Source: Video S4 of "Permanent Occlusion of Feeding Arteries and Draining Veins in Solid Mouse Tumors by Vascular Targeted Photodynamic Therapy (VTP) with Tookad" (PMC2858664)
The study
The authors graft MADB106 rat mammary carcinoma cells under the skin of the earlobe of CD1 nude mice and image the blood vessels live, in anaesthetised animals, during photodynamic therapy with Tookad. Tookad is a light-activated drug, injected into a tail vein, that generates reactive oxygen species when lit at 763 nm. The lit field covers the whole earlobe, both tumor and healthy surroundings.

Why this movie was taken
It is the angiography of the treated area during treatment. Single grey-scale panel from a fluorescence macroscope. Bright signal is 250-kDa dextran-FITC, injected into the blood as a marker of the blood pool. The field holds tumor vessels, including arteries feeding and veins draining the tumor, and vessels of the surrounding tissue; none is labelled in the frames. The printed clock runs from 0 to 299 sec, about 1 s per frame; whether 0 is exactly treatment onset is not stated for this file. No scale bar.

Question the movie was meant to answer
Do the shape, width and dextran signal of the vessels change during treatment, and if so when and where?

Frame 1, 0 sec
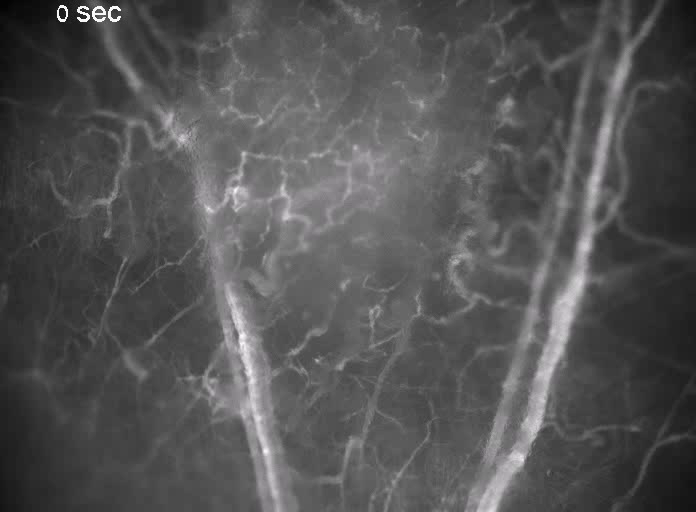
The ear circulation is open and carrying plasma through both the tumor and its surroundings: 250-kDa dextran fills continuous vessels from large trunks to fine branches. Two paired trunks flank the tumor bed, each probably an artery with its companion vein, although one still frame cannot show flow direction. In one pair, two vessels of similar width partly overlap, so their dextran adds up to a bright central band. In the other, a wide bright outer vessel runs beside a slimmer inner one. Between the pairs lies a network of kinked, irregularly branching vessels, typical of tumor angiogenesis, probably with some remodelled host vessels.

Normally, arteriolar smooth muscle sets vessel width and so downstream flow, endothelium keeps large molecules in the blood and its surface free of clots, and veins drain the bed. Tumor vessels often have poor muscle and pericyte cover, so they depend on the arteries feeding them. The diffuse glow in the tumor could be dextran that has already leaked, or out-of-focus capillaries; only a change over time can tell.

From other work, when light follows soon after injection the sensitizer is still in the blood, so damage falls mainly on vessels, which constrict, lose flow and clot (PMC7116708). The experiment asks whether that happens here, and whether feeding arteries, draining veins and healthy vessels differ. The trunks are wide and unbroken, with no obvious arrest, which gives the baseline, though treatment may already have begun.

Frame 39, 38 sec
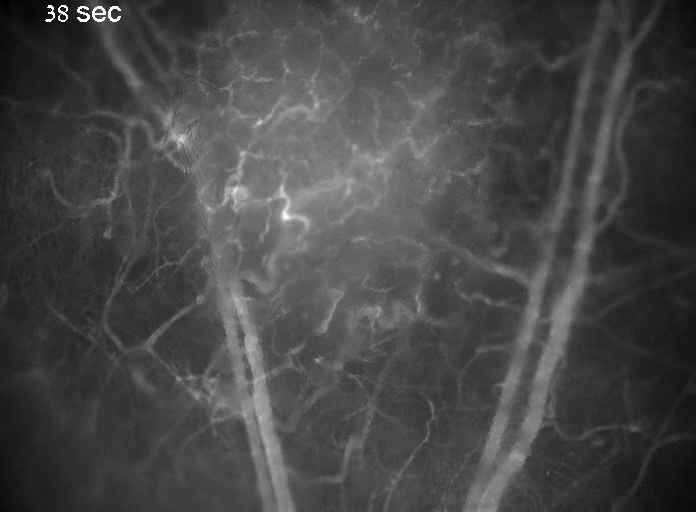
The overlapping pair of trunks is already narrowing, the first clear change in large vessels. From about 25 s both of its vessels draw in along their whole visible length, and by 38 s the bright central band has been replaced by a dark gap between two separate columns. Their combined dextran-filled width has dropped by about a third. Such an even, gradual loss of width fits active smooth-muscle constriction; a lining of platelets along the wall could also thin the plasma column. The band faded because the two lumens no longer overlap. In the opposite pair, the outer vessel keeps its width but dims toward its partner after about 20 s, so dextran is probably mixing there, or more red cells are diluting the labelled plasma.

Plasma is also being redistributed among small vessels. Beside the inner vessel of the opposite pair, a coiled vessel loses its dextran by about 19 s, and a straighter branch becomes visible soon after. Outside the tumor on the narrowing flank, a forked vessel fills in. Within the tumor, a kinked segment brightens while neighbouring links fade and partly return. Rising trunk resistance could redirect flow this way, although poorly regulated tumor networks also fluctuate by themselves. The tumor's own glow changes little, so there is no firm evidence of new leakage.

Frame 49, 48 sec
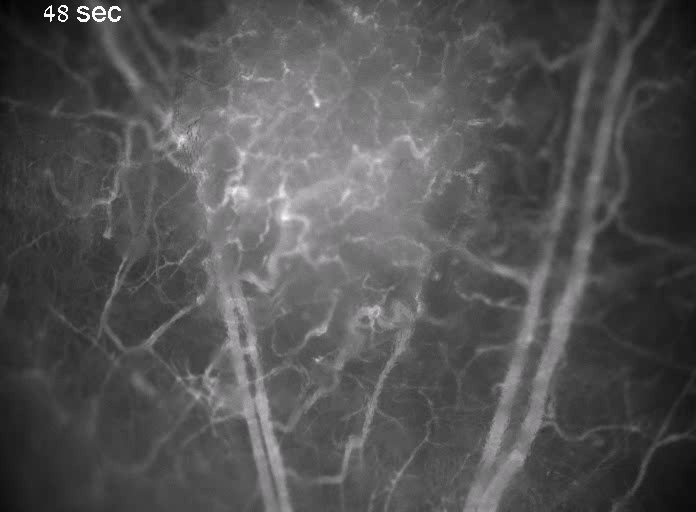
Plasma is now moving through the tumor along new routes, slowly enough to follow. From the bright kinked segment, dextran fills the loop leading toward the vessel beside the flanking trunk by about 43 s, then advances into a side branch until 48 s. At the tumor's lower edge, a coil brightens and the straight vessel running away from it fills from about 45 s. Meanwhile an arched link higher in the tumor fades, leaving a bright dot at one end.

This ordered gain and loss strengthens the case for rerouted flow over a focus shift. The pair of trunks beside the loop gives a likely reason: both its vessels keep narrowing, and each now holds only about half its starting width of dextran, so resistance on that flank must be rising steeply. Cell plugging in some links, or unstable tumor perfusion, could add to it. The dot could be plasma trapped at a block.

The opposite pair holds its width, so the constriction is so far one-sided. The tumor's diffuse glow rises, but filling capillaries could explain it as well as leakage.

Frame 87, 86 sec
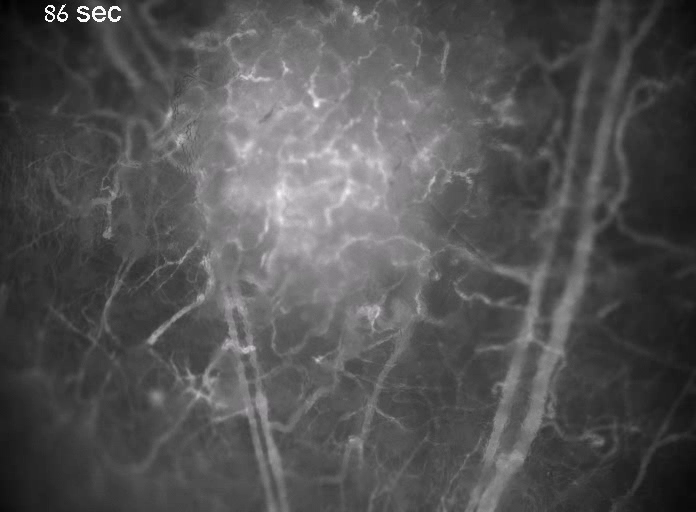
The tumor keeps losing some plasma routes and gaining others, and its first dark vessels appear. The loop that filled by 43 s fades from about 61 s, and the straight vessel leaving the tumor's lower edge dims. Deeper in the tumor, a diagonal vessel fills by 67 s, then a branched segment fills by 73 s and extends further by 80 s. High in the tumor, a short segment turns dark from about 72 s and sharpens to 86 s, and a faint dark line follows the kinked vessel from about 83 s. Red cells exclude dextran and absorb light, so these are probably columns of packed cells. The tumor's glow also strengthens relative to tissue outside it and blurs vessel edges, which fits dextran crossing damaged endothelium, although deeper capillaries filling could add to it.

Outside the tumor, the forked vessel loses its junction, so its two limbs are disconnected; the tumor-facing limb brightens to an abrupt end, probably plasma stalled behind a constriction or plug. In the flanking pair beside it, the dextran columns are now well under half their starting width, and the inner vessel of the opposite pair may be starting to narrow. Both pairs remain continuous, so supply is probably falling rather than stopped.

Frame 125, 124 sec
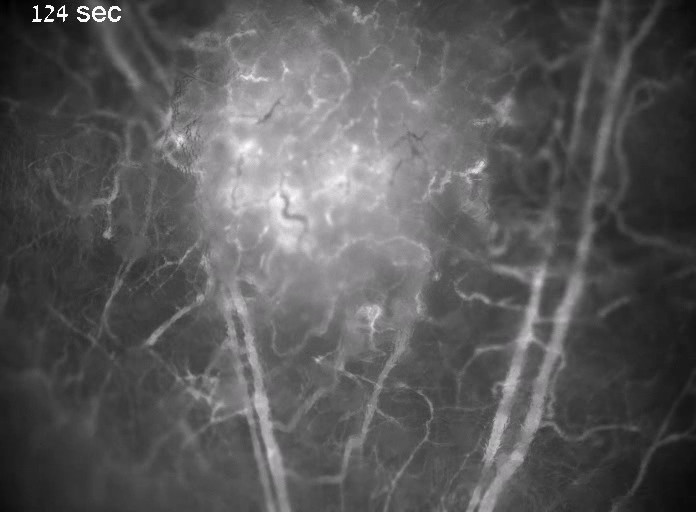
Red cells are packing more tumor vessels while the trunks of the wider pair begin to fail. The kinked vessel darkens strongly to 124 s, and a branched vessel near the opposite tumor edge darkens from about 88 s. When plasma escapes through damaged endothelium, the cells left behind exclude dextran, so stagnant columns of packed cells would stand out as silhouettes; clots could look similar. The whole field brightens late in this interval, so the core's glow has grown only modestly beyond it. Leakage therefore remains probable rather than shown.

In the wider pair, the inner vessel's stretch alongside the tumor fades from about 100 s and is nearly lost by 122-124 s, but it brightens below a side-branch junction. Its wide companion stays open yet narrows from about 105 s, by roughly 10-20% at most levels. Constriction of both vessels therefore fits better than closure of one alone; a clot in the inner vessel remains possible. In the other pair, the outer vessel is thinner than its brighter partner, and a bright cross-link disappears by about 112-118 s. Below the tumor, a thin arched vessel fills by 111 s, so plasma is still being rerouted.

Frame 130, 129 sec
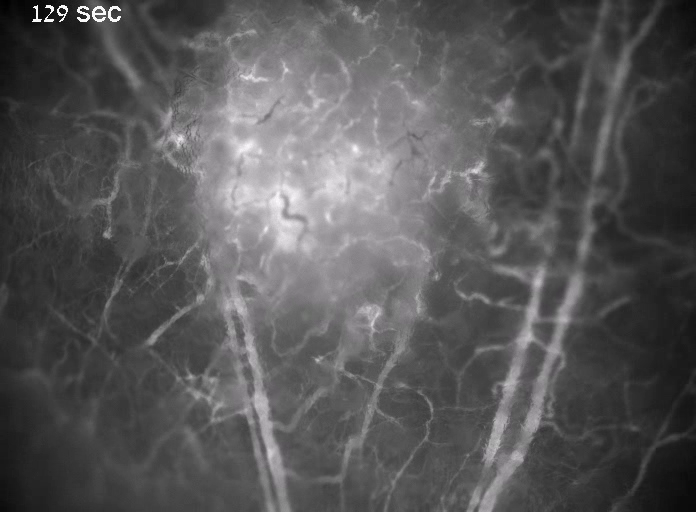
Red cells are probably packing more tumor vessels as plasma leaves them. The kinked dark vessel keeps its course, as expected of a stalled column. A thin vessel beside the bright tumor core becomes a clearer dark line by about 127 s. Near the opposite edge, the branched silhouette loses some fine upper twigs while its lower limb darkens. That change suggests some packed cells still shift, which fits slow, sludging blood there better than one fixed clot, although a small focus change could add to it. The surrounding glow stays strong, so leaked dextran is not being cleared noticeably.

The wide outer trunk has narrowed a little more and now holds about 10-30% less width of dextran than at 100 s. Outside it, the branches stay filled, one of them fading only slightly, while a thin link running across the pair to a forked branch becomes clearer through this interval. Plasma is therefore still finding outlets beyond the tumor. The partly emptied inner trunk vessel has not refilled, which makes a brief flow fluctuation less likely.

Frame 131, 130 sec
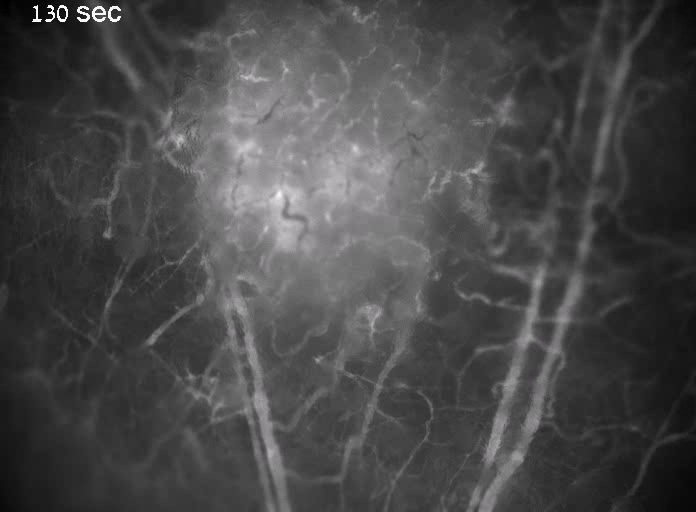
The vessels did not visibly change state in this second. The tumor's glow drops, but trunks, side branches and background tissue dim with it, all by about a sixth. Leaked 250-kDa dextran could not leave tissue, nor plasma dextran leave the blood, that fast everywhere at once, so a change in excitation or detection is the likely cause. Absolute brightness across this step therefore cannot be read as clearance or lost perfusion.

Contrast within the frame is the safer guide, and it holds. The kinked vessel, the diagonal one higher in the tumor and the branched one near the opposite edge keep their dark lumens and courses, which fits packed red cells that are stalled or moving very slowly, with clot still possible. Neither flanking pair changes width; the narrower pair and the wide outer trunk stay continuous, and the upper part of the inner trunk vessel has not refilled. Tumor flow thus appears to be failing locally while the large vessels beside it still contain labelled plasma, though their filling alone does not prove flow.

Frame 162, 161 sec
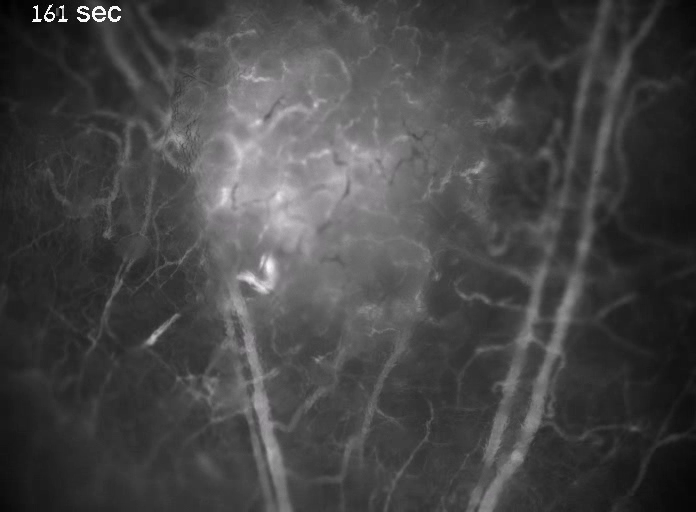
Blood in the tumor is sludging rather than fixed. The kinked vessel's dark column clears from its upper end by about 140 s, and by 151 s dark segments lie further along its path, so its packed cells probably crept onward. My reading of it as stalled was too strong, and a fixed clot there is less likely. Other dark segments appear in neighbouring links by 146 s.

Beside the narrower flanking pair, a V-shaped vessel fills one limb by 135 s and the other by 140 s, then stays brighter than the trunks. It probably holds cell-poor plasma, perhaps trapped. The forked vessel's remaining limb brightens, then shrinks to an isolated fragment by 161 s, which fits plasma sealed between closures. The pair's outer vessel fades near the tumor, consistent with progressing constriction.

In the wider pair, however, the inner vessel's upper part refills by 161 s while a side branch joining it fades. That interruption was therefore reversible, favouring spasm or shifting pressure over lasting clot.

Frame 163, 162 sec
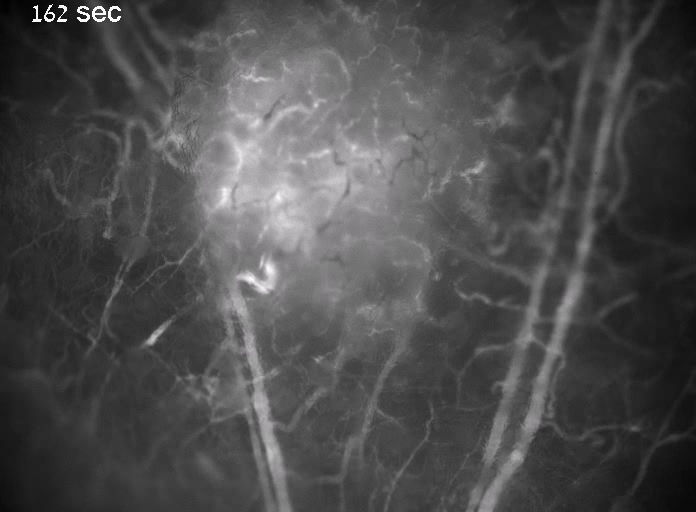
The vessels are in essentially the same state one second on, so whatever still moves in the tumor does so slowly. The dark segments just beyond the kinked vessel, the diagonal one and the branched one keep their positions and lengths, which fits packed red cells that creep over tens of seconds or pause between shifts. One second cannot separate these from a full stop.

The tumor's glow rises, but the surrounding tissue and trunks brighten by about the same tenth, so a change in excitation or detection is more likely than a burst of leakage.

The only local hint of change is in the isolated plasma pockets. The forked vessel's remaining fragment looks a little shorter at its tumor-facing end, and the upper limb of the V-shaped vessel is slightly dimmer there. Plasma may be squeezed or drained from them, but both changes are small. The trunks keep their width, and the inner vessel of the wider pair stays refilled.

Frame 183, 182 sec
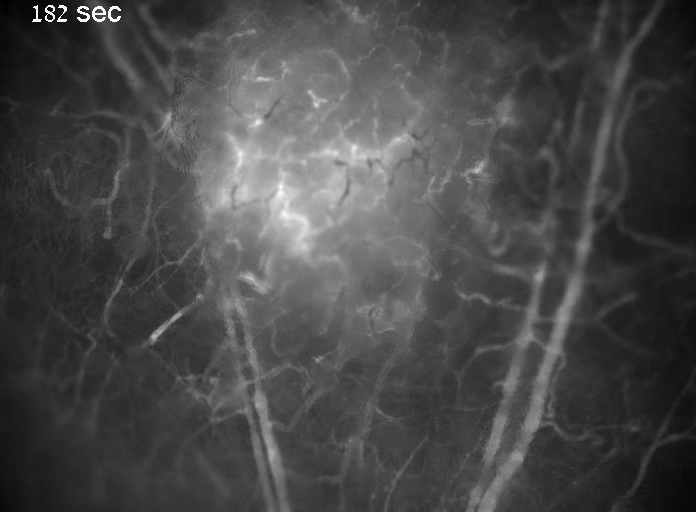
Vessels are still closing and reopening, so flow is intermittent rather than permanently blocked. In the wider pair, the inner vessel's upper part loses its dextran again from about 176 s, down to the same side-branch junction as before, while that branch regains signal. This repeat at one site favours recurring spasm or alternating pressure over clot; the lower part is probably now fed through the branch. Its wide companion widens again by about a tenth at most levels from 165 to 178 s, which shows that its earlier narrowing was partly reversible.

The plasma pockets were not sealed: the V-shaped vessel empties by 165 s and partly refills from 179 s, and the forked vessel's fragment lengthens back toward the tumor.

In the tumor core, the kinked vessel that was dark at 129 s now refills with plasma by 165 s, reaching its lower end by 169 s, while a branch lights up beside it. Packed red cells can therefore be flushed out, which argues against a fixed clot there. The lower part of a curved dark column beside the core also gives way to brighter lumen, but its upper part and other dark segments persist. The straight vessel leaving the tumor's lower edge, visible again at 162 s, fades, so this route is failing again.

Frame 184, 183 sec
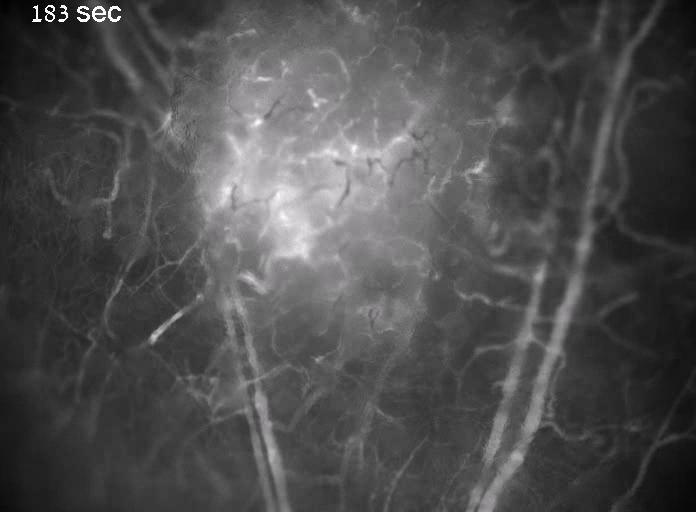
Dextran in the tumor core spreads out of its vessel within a second. The kinked vessel that had refilled by 165-169 s loses its distinct bright column, and the lower part of the bright vessel on the core's flank fades with it. The tissue right beside the column brightens as the column fades, and the core as a whole loses no signal relative to the rest of the tumor. If red cells had simply pushed the plasma away, the core should have dimmed. Sudden leakage through a failing wall therefore fits better, although plasma spreading into deeper capillaries would look similar. Neighbouring dark segments remain sharp, so focus loss is unlikely. The whole field also brightens a little, which says nothing about leakage.

Red cells do take over at least one link: a branch beside the curved dark column, bright a moment ago, is now a dark arc.

Tumor vessels can thus change abruptly in some links while others hold packed cells, so slow creeping is not the only behaviour. The flanking trunks and outside vessels are unchanged, so this switch is local to the tumor.

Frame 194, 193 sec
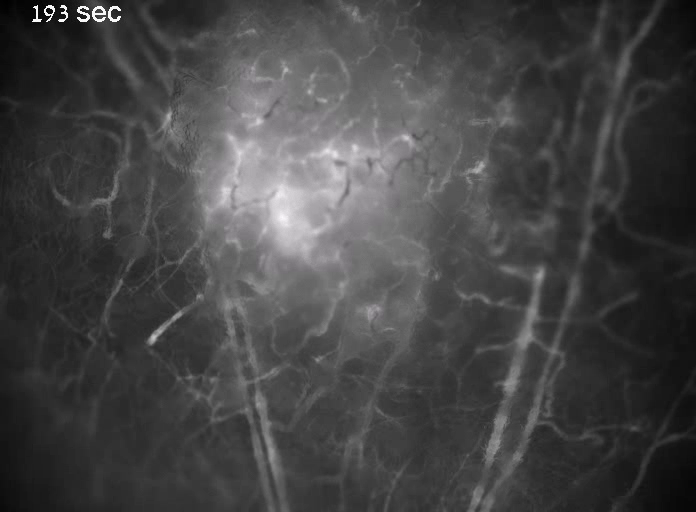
The wide outer trunk of the wider pair is narrowing again, this time further. It slims along its visible length from about 183-185 s, loses another 10-25% of its width by 193 s and dims, while its inner companion stays filled below the side-branch junction. Smooth, continuous narrowing fits active smooth-muscle constriction better than a clot, which would more likely cause a local break. If this trunk is a vein, though, it could be shrinking passively as inflow falls. With both vessels of the pair affected, and flow direction unseen, either could be the artery.

In the tumor core, the glow around the former plasma column keeps growing relative to the rest of the tumor, as continuing leakage would cause. A vessel along the tumor's lower part fills from about 188 s and its plasma reaches further down by 193 s, while the loop near the narrower pair fades. The curved dark column beside the core holds its course, consistent with packed red cells. Local rerouting therefore continues even as this large trunk narrows.

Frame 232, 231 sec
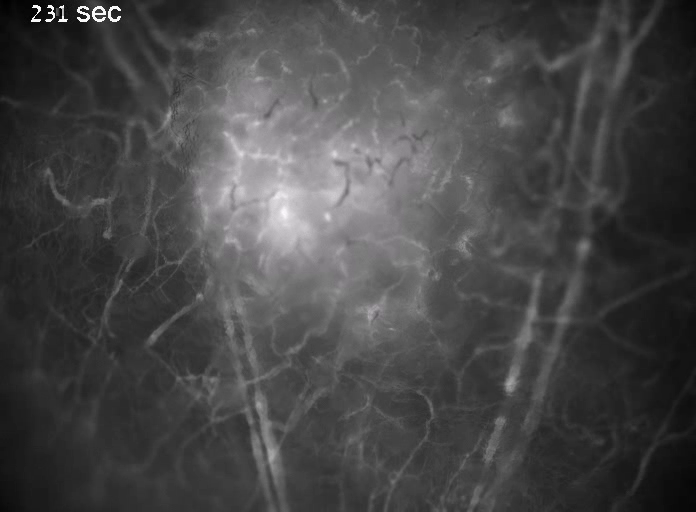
The wider pair now switches state as a unit and then starts to break up. Its outer trunk is thinnest near 200 s, about half its starting width beside and below the tumor, then reopens abruptly at 206-208 s. In the same seconds the inner vessel's upper part refills. So sudden and joint a change points to a shared shift in pressure or released spasm. The reopened trunk is wider but dimmer, probably because red-cell-rich blood has re-entered. Its upper end, where a branch joins, then empties between about 212 and 228 s. From 219 to 226 s a boundary between brighter and dimmer contents slides down the lower trunk slowly enough to follow, so flow there is very slow. The inner vessel's lower part dims, and by 231 s dark gaps divide it into bright beads, which fits patchy spasm, with clots or packed red cells possible.

Outside the tumor, the sealed-looking plasma segment beside the narrower pair thins and fades between 218 and 225 s, while an arched vessel below the tumor fills after 206 s.

In the tumor, plasma brightens a forked vessel by 212 s, then enters its sideways branch, but the vessel on the core's flank shrinks to a dot. A new dark column appears higher up from about 200 s and the curved one persists.

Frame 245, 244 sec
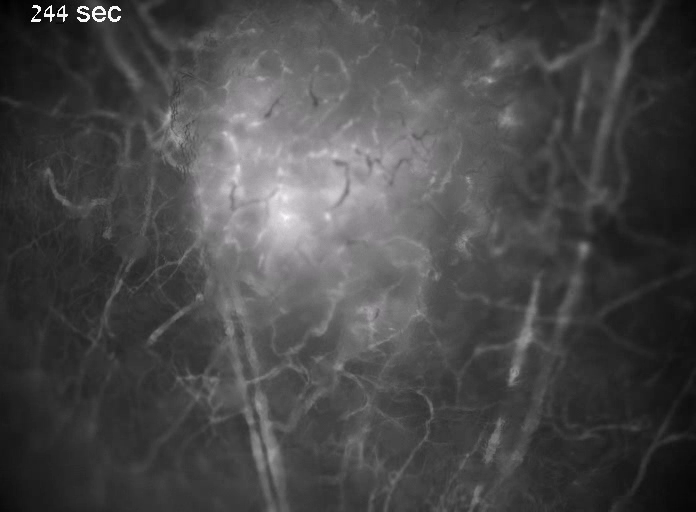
Both large vessels of the wider pair are now losing continuous plasma filling. The inner vessel's upper part empties again, shrinking to a thin isolated streak by about 240 s, and its lower beads become slimmer and shorter. Segmental constriction squeezing plasma out would explain this better than clot alone. The outer trunk pinches from just before this interval and has a dark gap by about 238 s, just above a bright rounded end. That suggests spasm, a clot or packed red cells at one site. Below the gap, the boundary that had slid down the trunk now creeps back up toward it, so blood in this segment is no longer being driven steadily in one direction. The narrower pair remains continuous.

In the tumor, the forked vessel's sideways branch breaks into beads by about 238 s, probably as red cells interrupt its plasma, while the dark columns nearby barely move. Yet the winding vessel at the tumor's lower edge brightens, its links toward the narrower pair fill by 244 s, and a thin vessel outside the wider pair fills too. Plasma is therefore still finding alternative routes, perhaps driven by pressure changes as the trunks close.

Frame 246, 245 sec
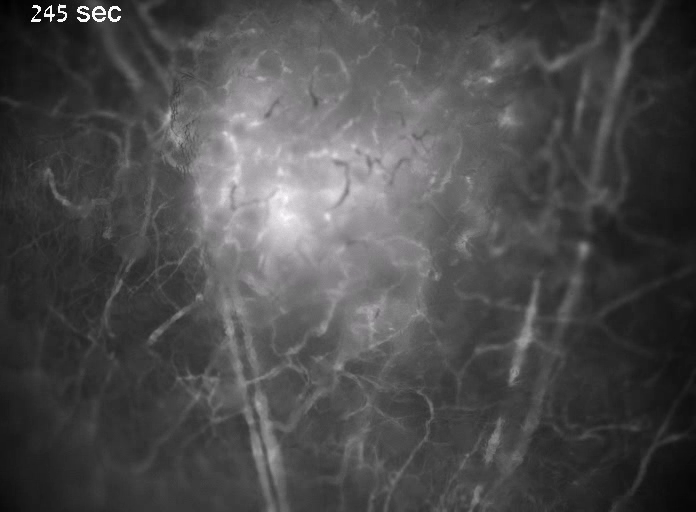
The vessels stay in almost the same state through this second, so the closures in the wider pair are being held rather than flickering. The outer trunk keeps its dark gap just above the bright rounded end, and the inner vessel's isolated streak and lower beads keep their positions and lengths. A gap that has now lasted about seven seconds is unlikely to be a clump of red cells passing in fast flow. Sustained spasm, a clot or stalled packed cells still fit, and one second cannot separate them. The narrower pair remains continuous.

In the tumor, the main dark columns keep their courses, consistent with red cells that are stalled or creeping. The core's small bright spot softens into the surrounding glow. A little plasma may have left that vessel or been diluted by red cells, but a slight focus change is equally plausible, so this is not evidence of a new burst of leakage.

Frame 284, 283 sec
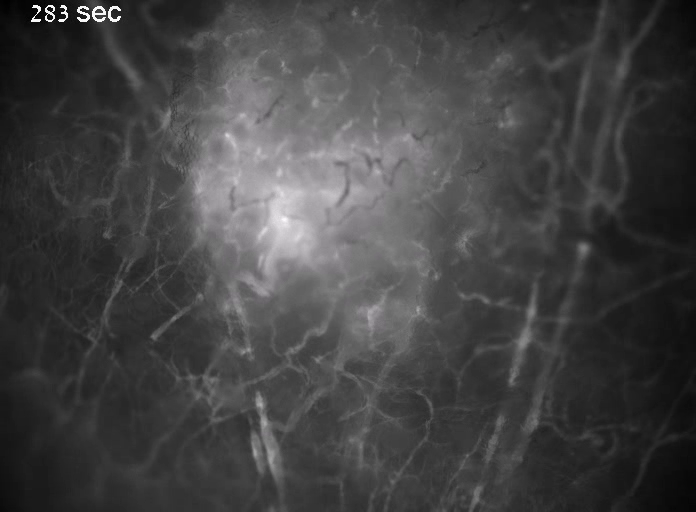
The narrower flanking pair is now closing too, so both large pairs beside the tumor have lost continuous plasma filling. Its outer vessel thins from about 256 s; its inner vessel breaks just below the tumor at 266-267 s. In the same seconds the stumps above and below the break brighten, and the V-shaped vessel beside the pair, which had lost its last dextran by 264 s, refills. Plasma pushed both ways from a pinching segment would do this, so local constriction fits better than a clot, although packed red cells could fill the gap. By 283 s only a thin, ragged upper remnant and tapered lower columns remain. Above the tumor, a slimmer vessel running beside the continuing trunk also empties by about 263 s.

In the wider pair, the inner vessel's upper streak lengthens faintly, but the stretch below it stays nearly empty, so this segment no longer recovers fully as it did before. The outer trunk's gap has lasted about 45 s, favouring sustained closure or a clot there.

Plasma brightens a winding vessel below the tumor core by about 278 s, perhaps diverted from the closing pair. Nearby, a bright dot gives way to a branched dark column from about 270 s, while a dark column higher up disappears by 264 s. Red cells are therefore still shifting between tumor links.

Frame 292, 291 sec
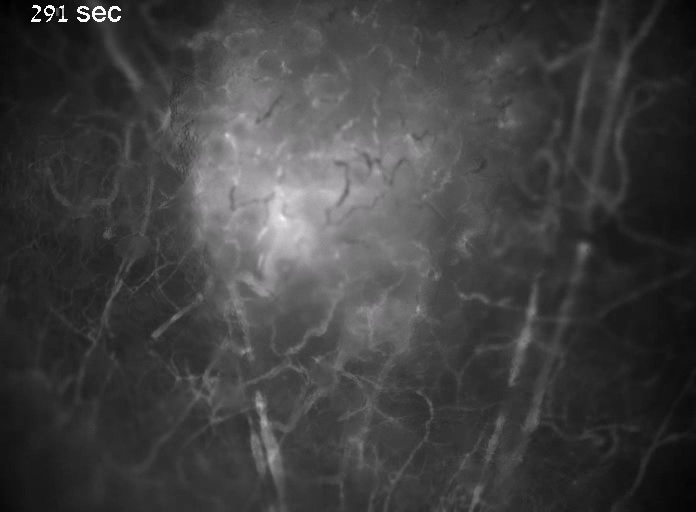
The closures beside the tumor are now being held, with only small shifts of plasma inside it. Both ends of the gap in the narrower pair keep their positions, and its tapered lower columns stay filled. In the wider pair, the outer trunk's gap has now lasted about 50 s above the same bright rounded end, so sustained spasm, a clot or stalled packed cells fit better than a passing obstruction. The inner vessel's upper streak stays filled, the stretch below it stays nearly empty, and its lower beads barely move. Dextran held in such fixed segments suggests little through-flow, though filling cannot measure it.

In the tumor core, the bright spot lengthens upward along the top of the kinked vessel, so a little plasma is probably re-entering it, while the forked plasma vessel at the lower edge fades. A small focus change could contribute to both. The main dark columns keep their courses, while the branched one near the opposite edge loses its fine twigs, so a few packed cells may still be shifting there.

